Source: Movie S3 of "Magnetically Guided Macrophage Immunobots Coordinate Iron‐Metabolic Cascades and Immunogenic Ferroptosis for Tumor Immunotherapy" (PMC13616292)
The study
The authors let mouse bone marrow-derived macrophages engulf 5 µm silica beads half-coated with hard-magnetic FePt and carrying LPS on the other half ("microrollers"). They test how these loaded cells move in external magnetic fields and how they act on tumours. A cell may hold one, two, or three or more microrollers.

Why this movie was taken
It compares the locomotion of cells under a rotating magnetic field without and with a pulsed re-magnetization step applied after uptake, meant to realign the magnetic moments inside the cell. Left panel, "Pre-magnetized": before that step. Right panel, "Re-magnetized": after it. The images are grey transmitted-light views without a fluorescent marker. Printed labels give the field: 10 Hz, 10 mT in the first frame and 30 Hz, 10 mT in the last. Scale bar 100 µm. No clock is printed, and playback speed and frame interval are not stated. The surface under the cells is not stated for this movie.

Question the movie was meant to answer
How do loaded cells in the two panels move at each rotation frequency, and do the panels differ?

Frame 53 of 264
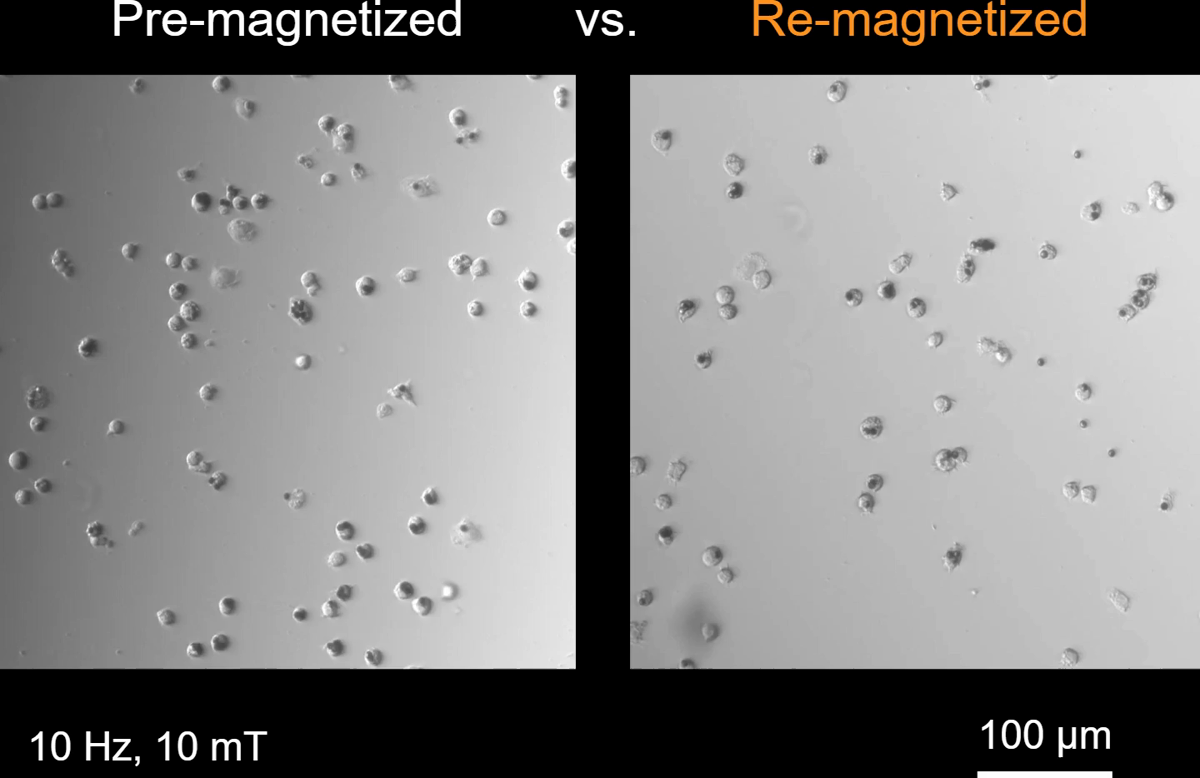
These macrophages have been turned into magnetic rollers by phagocytosis, the process in which actin-driven membrane wraps a particle and seals it into a phagosome. Each engulfed 5 µm bead carries a permanent moment in its FePt cap, so a rotating field exerts a torque on it. If phagosome and cytoskeleton pass that torque to the whole cell, the cell can roll and friction with the surface turns rotation into travel; if the bead slips inside, it spins without moving its host. Beads engulfed in different orientations may partly cancel one another's moments, which the re-magnetizing pulse is meant to correct. Viscous drag and adhesion oppose rolling, so a weak net moment should fail to follow faster rotation sooner.

Here, at 10 Hz and 10 mT, most cells in both panels are round and roughly 10–15 µm wide, which suggests weak attachment. Many hold dark inclusions, probably opaque FePt caps, though bead number is often unclear. Pale cells lacking them may be unloaded and could serve as internal controls. A few flattened, ragged-edged cells are probably adherent and harder to roll. Small dark bodies among the re-magnetized cells are probably free microrollers. One still frame cannot show whether any cell is already rolling.

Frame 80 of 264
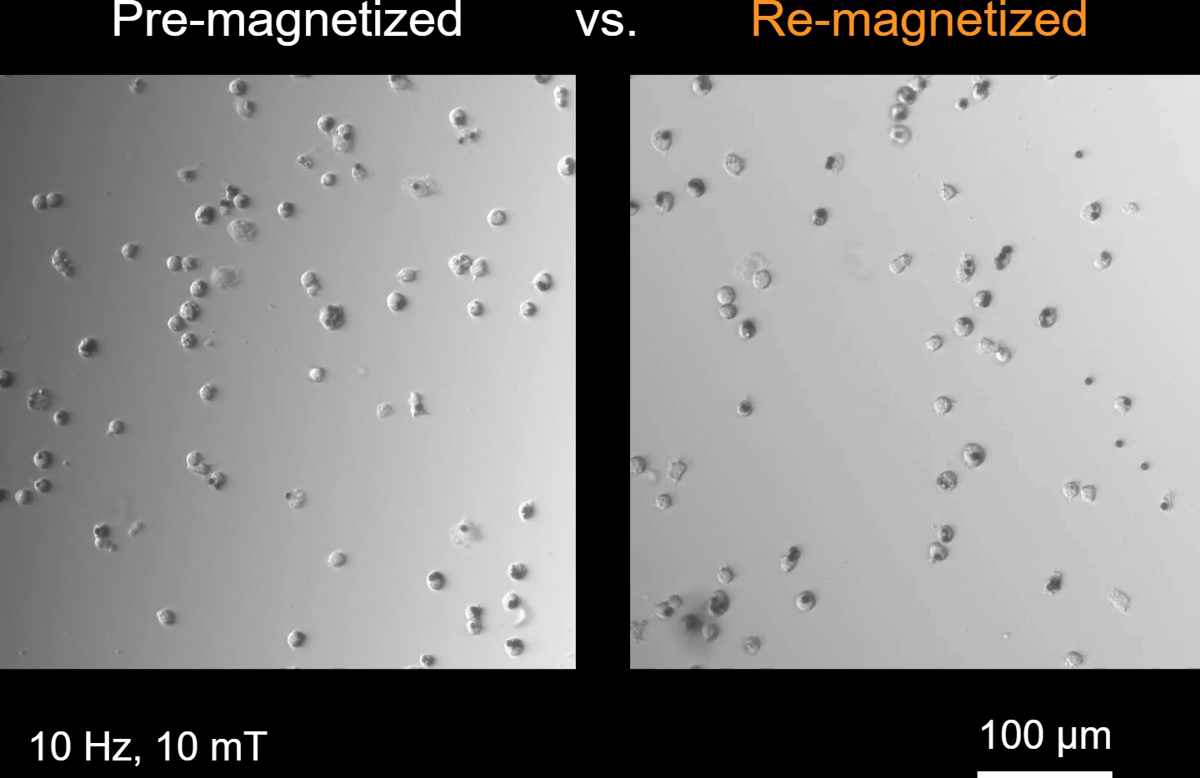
The loaded macrophages are now being driven across the surface. In both panels, round cells with dark inclusions travel steadily in one shared direction, while neighbouring pale cells hold position, which rules out stage drift; it says less about flow, because anchored cells would resist it. These tracks are too straight and uniform for crawling, and the inclusions change position within the moving cells, supporting rolling of the whole cell.

Among the re-magnetized cells, most round, loaded cells advance, many by about 40–75 µm, and one touching pair travels together. Pre-magnetized cells are more mixed: a group near the lower edge covers about 55–115 µm, at least as far as most re-magnetized cells, but the other movers manage only about 9–25 µm and several dark cells stay put. Some pre-magnetized cells therefore already roll well, while the typical one does not. Stronger net moments after re-magnetization could explain the difference, but bead number and adhesion could too.

Three of the probable free microrollers advance only about 30–40 µm. A wider body covers more ground per turn, so this fits rolling better than gradient pulling, where a bare bead's lower drag should usually make it faster. Some inclusion-bearing cells stay put in both panels, probably anchored.

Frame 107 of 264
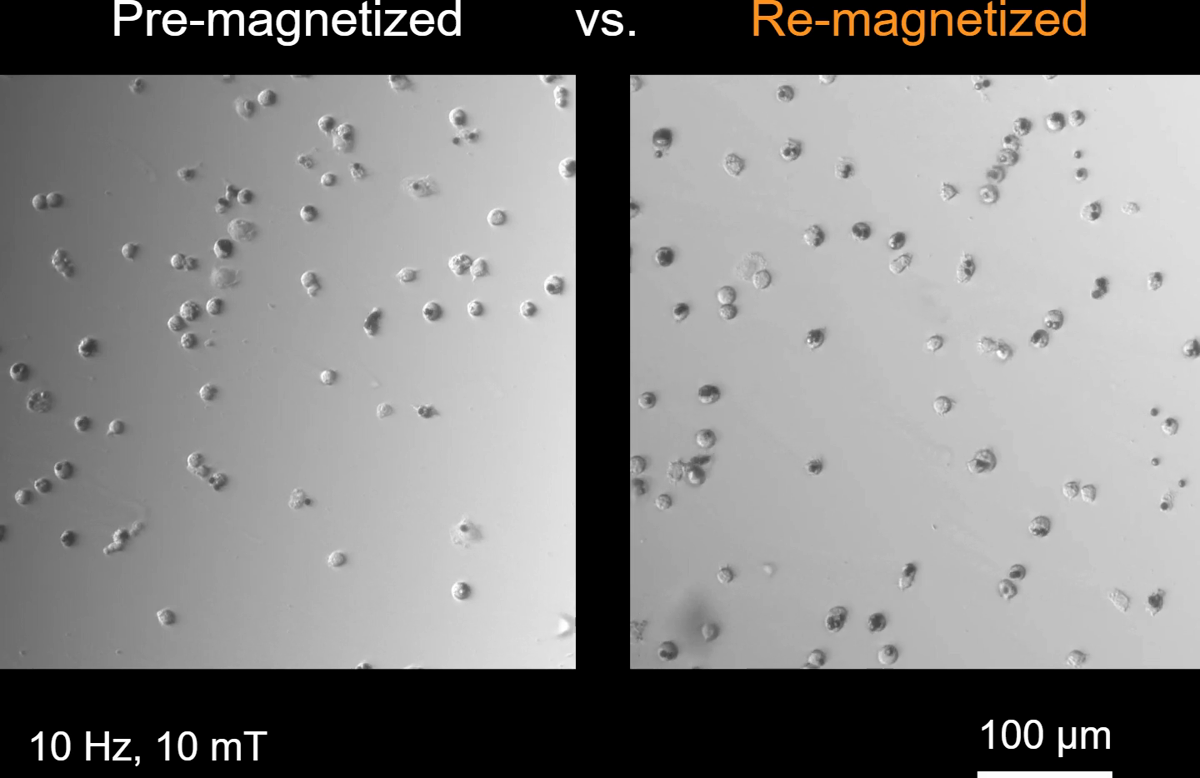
The re-magnetized macrophages keep rolling at a steady pace, and the gap between the panels widens. Most of their moving loaded cells cover roughly 50–80 µm, and several about 110–125 µm, whereas many pre-magnetized movers manage only 15–30 µm. A few pre-magnetized cells roll 55–60 µm, and the group beside the lower edge moves quickly out of view. Better-aligned moments would explain this contrast, though bead number and adhesion may still contribute.

Speed also varies between neighbours in the same field: two dark re-magnetized cells nearly catch a loaded cell ahead. The slower one probably slips, loses step or adheres more. A large, round, heavily loaded cell moves less than 10 µm, so cargo alone does not ensure travel.

Near the top edge, re-magnetized cells travel as a chain, possibly held by dipole attraction or cell contact. Probable free microrollers cover about 30–55 µm, still slower than the fastest cells, consistent with rolling. Pale cells stay put.

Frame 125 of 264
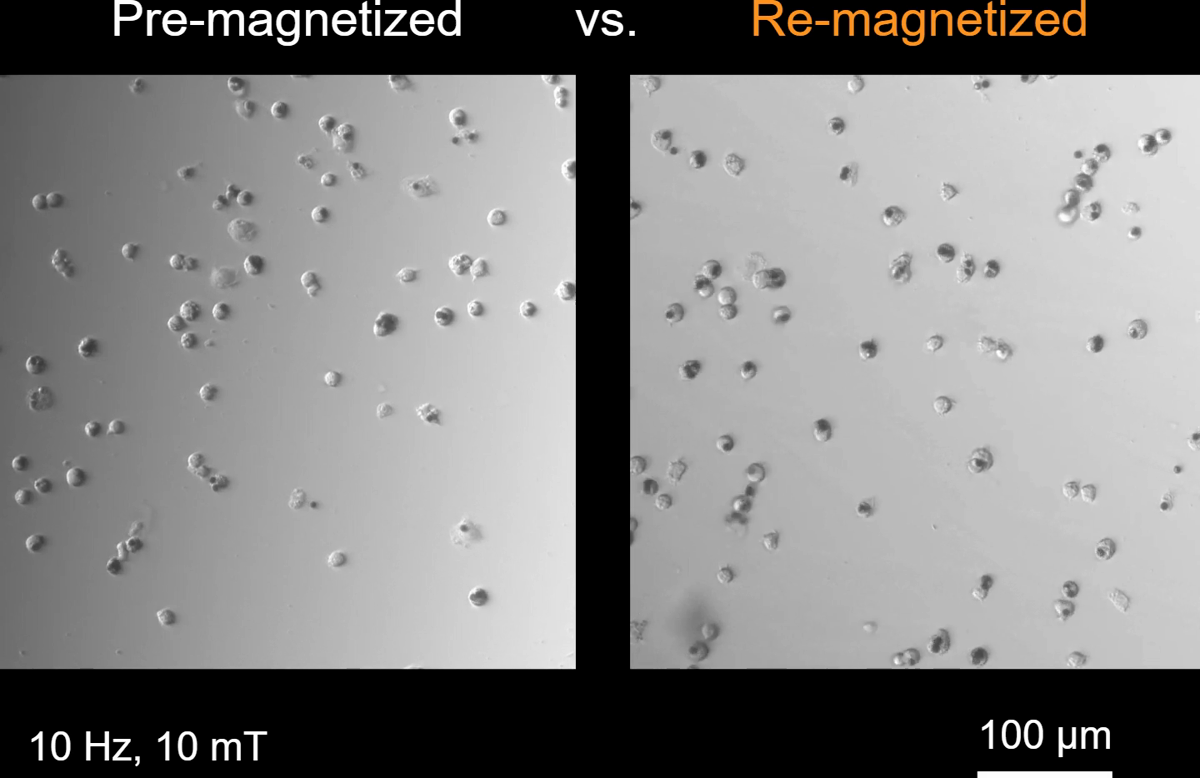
The rolling re-magnetized macrophages now meet stationary neighbours, and at least two pass loaded cells that stay anchored. Each overlaps the anchored cell, emerges on the far side and rolls on in its original direction. The overlap suggests climbing over or squeezing past, so their torque apparently overcomes brief cell contact. Adhesive bonds probably have too little time to strengthen. The anchored cells keep their position despite carrying dark inclusions, probably because substrate adhesion exceeds their magnetic drive. Other rollers pass pale cells without sweeping them along, and one has just overlapped a pale cell, so its outcome is open.

The difference between panels persists. The pre-magnetized footage holds still from about frame 119, so only the first 12 frames can be compared: most re-magnetized movers cover about 25–55 µm in that time, whereas most pre-magnetized movers manage about 5–13 µm and two cover about 25 and 42 µm. Before the hold, some slow pre-magnetized cells still show shifting inclusions, so weak net torque, slipping or partial adhesion could limit their travel. By the last frame the re-magnetized chain has advanced about 60 µm largely intact, supporting real attraction or adhesion between its members.

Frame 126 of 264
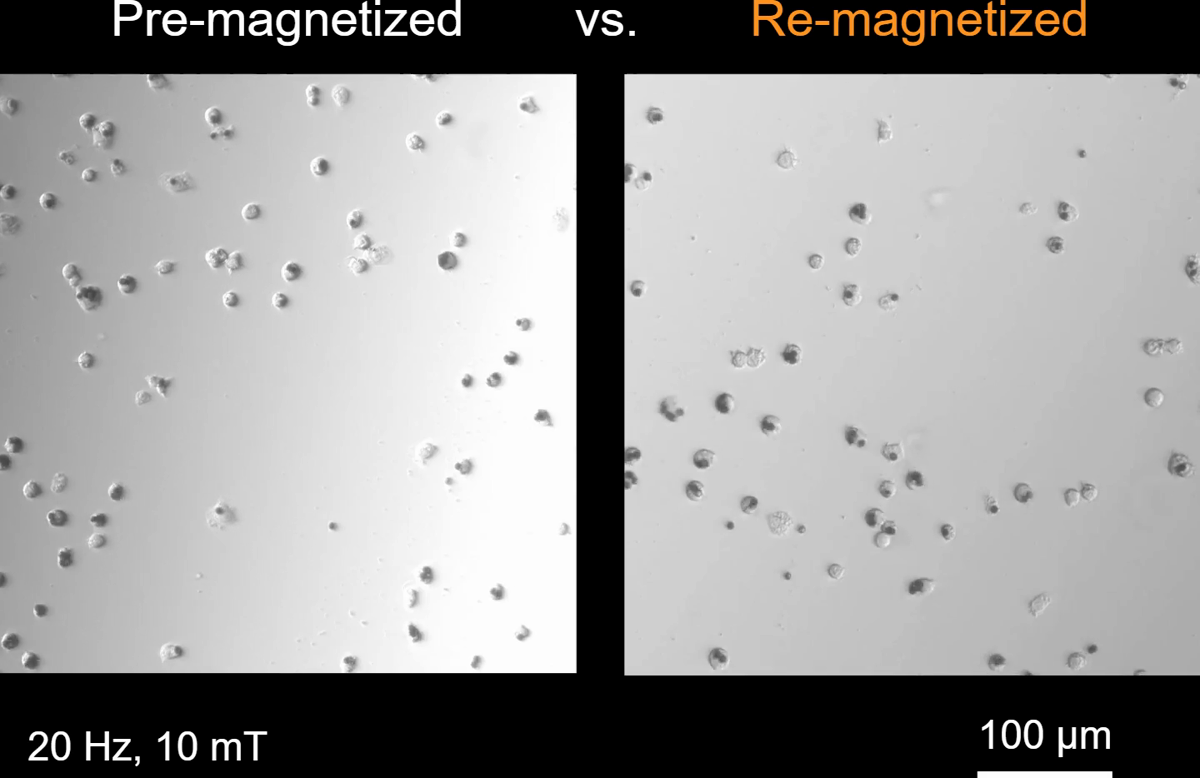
The macrophages now face a field turning twice as fast, 20 Hz at the same 10 mT, but their speed at this rate cannot be read yet: the movie has cut to a new clip with an unknown gap, so changed positions are not travel.

Anchored cells reappear in both panels. In the pre-magnetized panel, many pale or flattened cells and some with dark inclusions keep nearly the same arrangement, offset together by about 180 µm, as if the same area had been recentred. The re-magnetized view is mirrored left to right; once reflected and shifted, its pale pairs, several loaded cells and the large, heavily loaded cell that barely moved at 10 Hz all fall into place, whereas the rollers have changed. Firm adhesion, not lack of cargo alone, therefore holds these cells. Loaded cells remain mostly round, so the earlier rotation has not visibly stripped or flattened them.

Viscous drag torque rises with rotation rate while the available magnetic torque stays fixed. Cells that keep step could roll up to about twice as fast; those with weak net moments should slip or lose step and slow down.

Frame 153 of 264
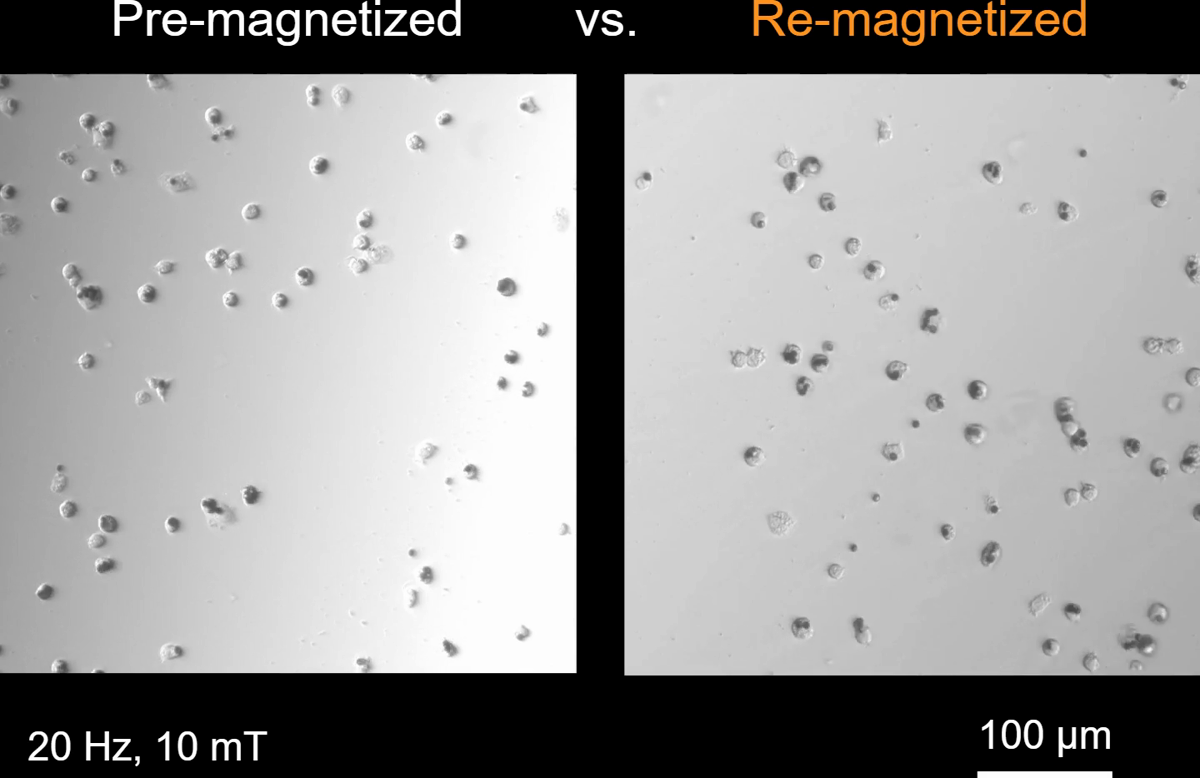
Doubling the rotation rate has not defeated the re-magnetized macrophages: many of their loaded, round cells roll about 100–190 µm, a slower group 50–85 µm, and one tumbling, elongated cell or pair passes an anchored neighbour and covers about 200 µm. Over an equal number of frames at 10 Hz, most covered 50–80 µm. Most pre-magnetized movers manage only about 10–30 µm, one large dark cell about 50 µm, and a few in the lower group considerably more.

The re-magnetized view is mirrored but its rollers still move toward the same side, so relative to their anchored neighbours they now travel almost exactly opposite to before. Reversed rotation of the field would do this (reversed playback would look alike); steady flow or self-directed crawling would not.

Free microrollers act as a control. Isolated ones travel about 50–60 µm per 27 frames in both panels, about twice their 10 Hz distance, so they keep step and both panels receive similar drive. That points to weaker net moments or poorer torque transfer inside pre-magnetized cells. One bead-sized body covers about 160 µm beside loaded re-magnetized cells, probably through magnetic or hydrodynamic coupling.

One re-magnetized cell creeps, then speeds up, as though its adhesions were yielding. Another cluster carries a pale cell along, so pale cells are not always left behind.

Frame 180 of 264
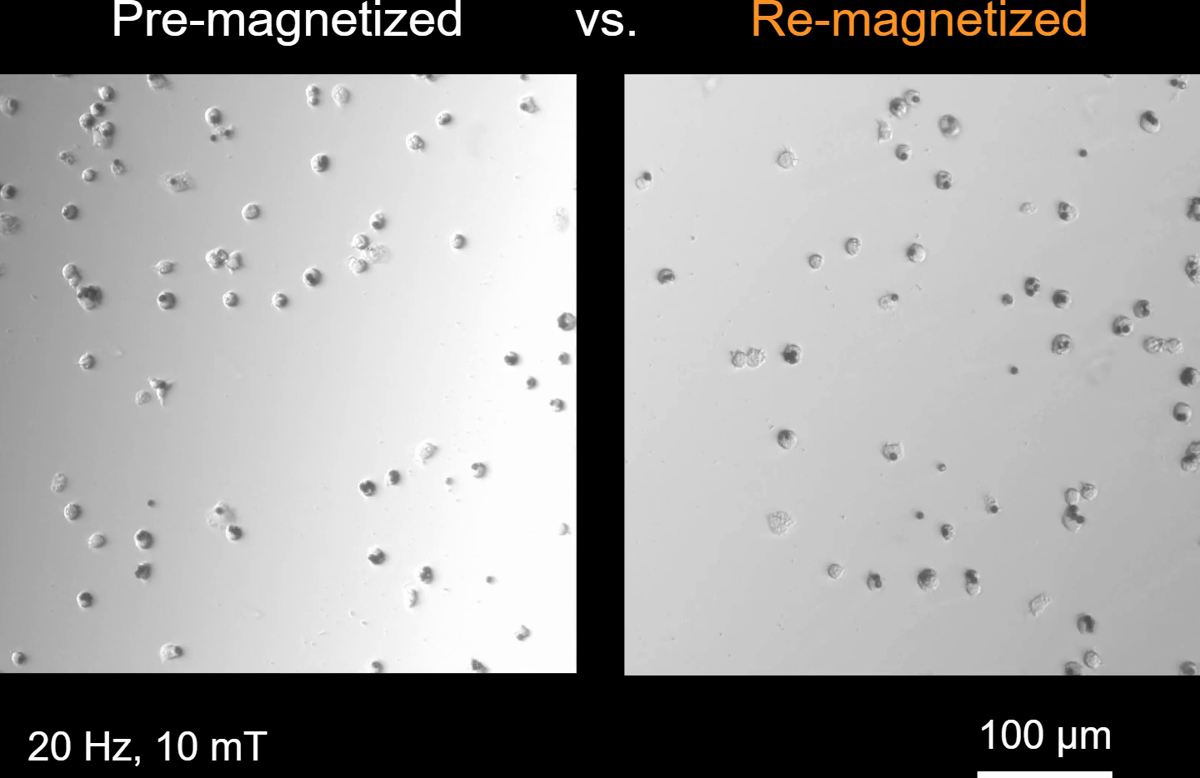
The re-magnetized macrophages sustain rolling at 20 Hz: most moving loaded cells cover another 85–185 µm, a slower group 30–70 µm, with no general slowing. The elongated body turns end over end while advancing about 215 µm, direct evidence that magnetic torque rotates the whole body rather than only its cargo.

Pre-magnetized cells still divide into classes. Most movers advance only 6–30 µm, two about 45–50 µm, but three in the lower group roll about 110–130 µm. Some therefore already have adequate net moments, perhaps through bead number or favourable bead orientation.

One bead-sized body in the re-magnetized panel supports coupling: close behind a group of loaded cells it moves about 5 µm per frame, then slows to about 2.6 µm per frame as they draw away, approaching the pace of isolated beads, which cover about 55 µm here. A slightly wider, pale-rimmed body also runs ahead of two loaded cells and slows as they overtake it, but it is probably a small loaded cell rather than a bare bead.

Adhesion remains a separate limit. A dark re-magnetized cell stays anchored as its neighbours leave, and rollers pass an adherent pale cell and a stuck bead without dislodging either. Another roller has just touched a pale pair, outcome open.

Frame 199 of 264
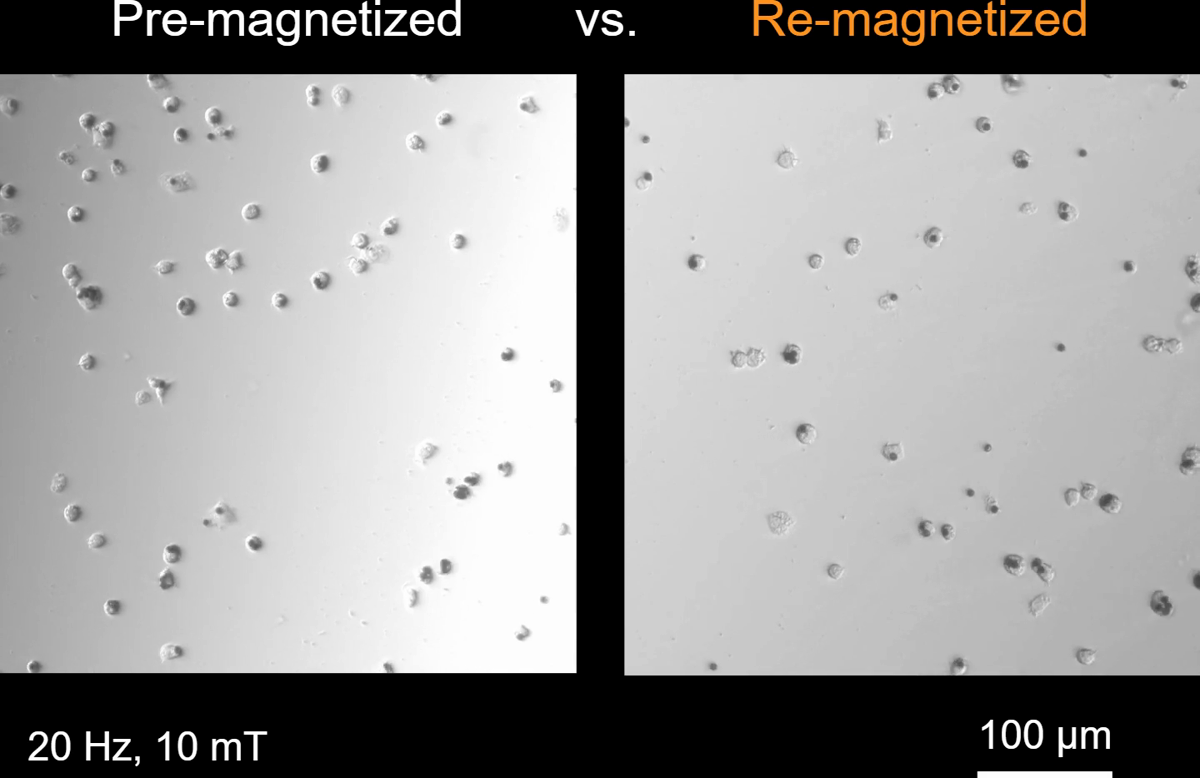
The re-magnetized macrophages keep rolling, but contact with neighbours now visibly limits some of them. One roller slows as it reaches an anchored loaded cell and ends beside it, probably because contact drag or a magnetic interaction offsets its drive. The roller that had just touched a pale pair works past it but covers only about 30 µm; the pair stays put.

Over this shorter interval, many re-magnetized movers cover about 50–100 µm and a slower subset 15–30 µm. Most pre-magnetized movers cover only 6–25 µm, but two loaded cells leave a stationary clump and roll about 50–65 µm, and two in the lower group cover 60–70 µm. Weak transport is therefore common there, but not universal.

Isolated free microrollers still match between panels, at about 38–46 µm, arguing against a weaker field on the pre-magnetized side. Near the end, re-magnetized rollers and free beads almost stop together, suggesting halted rotation or held footage rather than a cellular response.

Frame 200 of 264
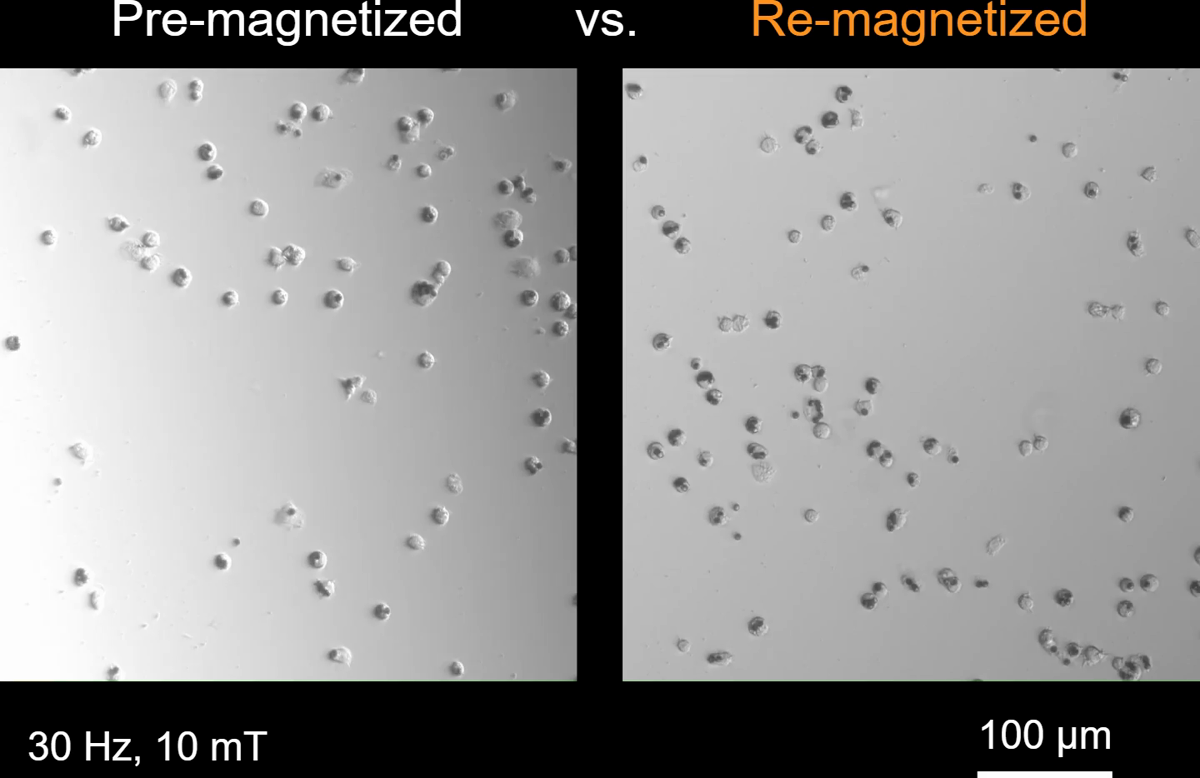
The macrophages now face 30 Hz at 10 mT, but this is another cut with an unknown gap, so one frame cannot show whether they keep step.

Both fields can be matched, and they sort cells by anchorage. The pre-magnetized view is now mirrored left to right, so travel would appear reversed if the field still turned in the same sense. Pale cells, flattened cells and many loaded ones keep their arrangement, while several dark cells in the lower group are displaced by about 12–30 µm, in the direction they were already rolling. In the re-magnetized view, shown about 10% smaller and so slightly understating distances against the printed bar, pale pairs and a dark cell beside one of them remain, yet many earlier rollers are gone and new loaded cells occupy the field. Crawling therefore contributed little during the gap, and substrate adhesion probably holds the persistent loaded cells.

The free bead at a flattened pre-magnetized cell's edge is gone and a bead now lies about 40 µm beyond that cell, so it was probably touching rather than engulfed. Loaded cells remain round, without obvious new spreading.

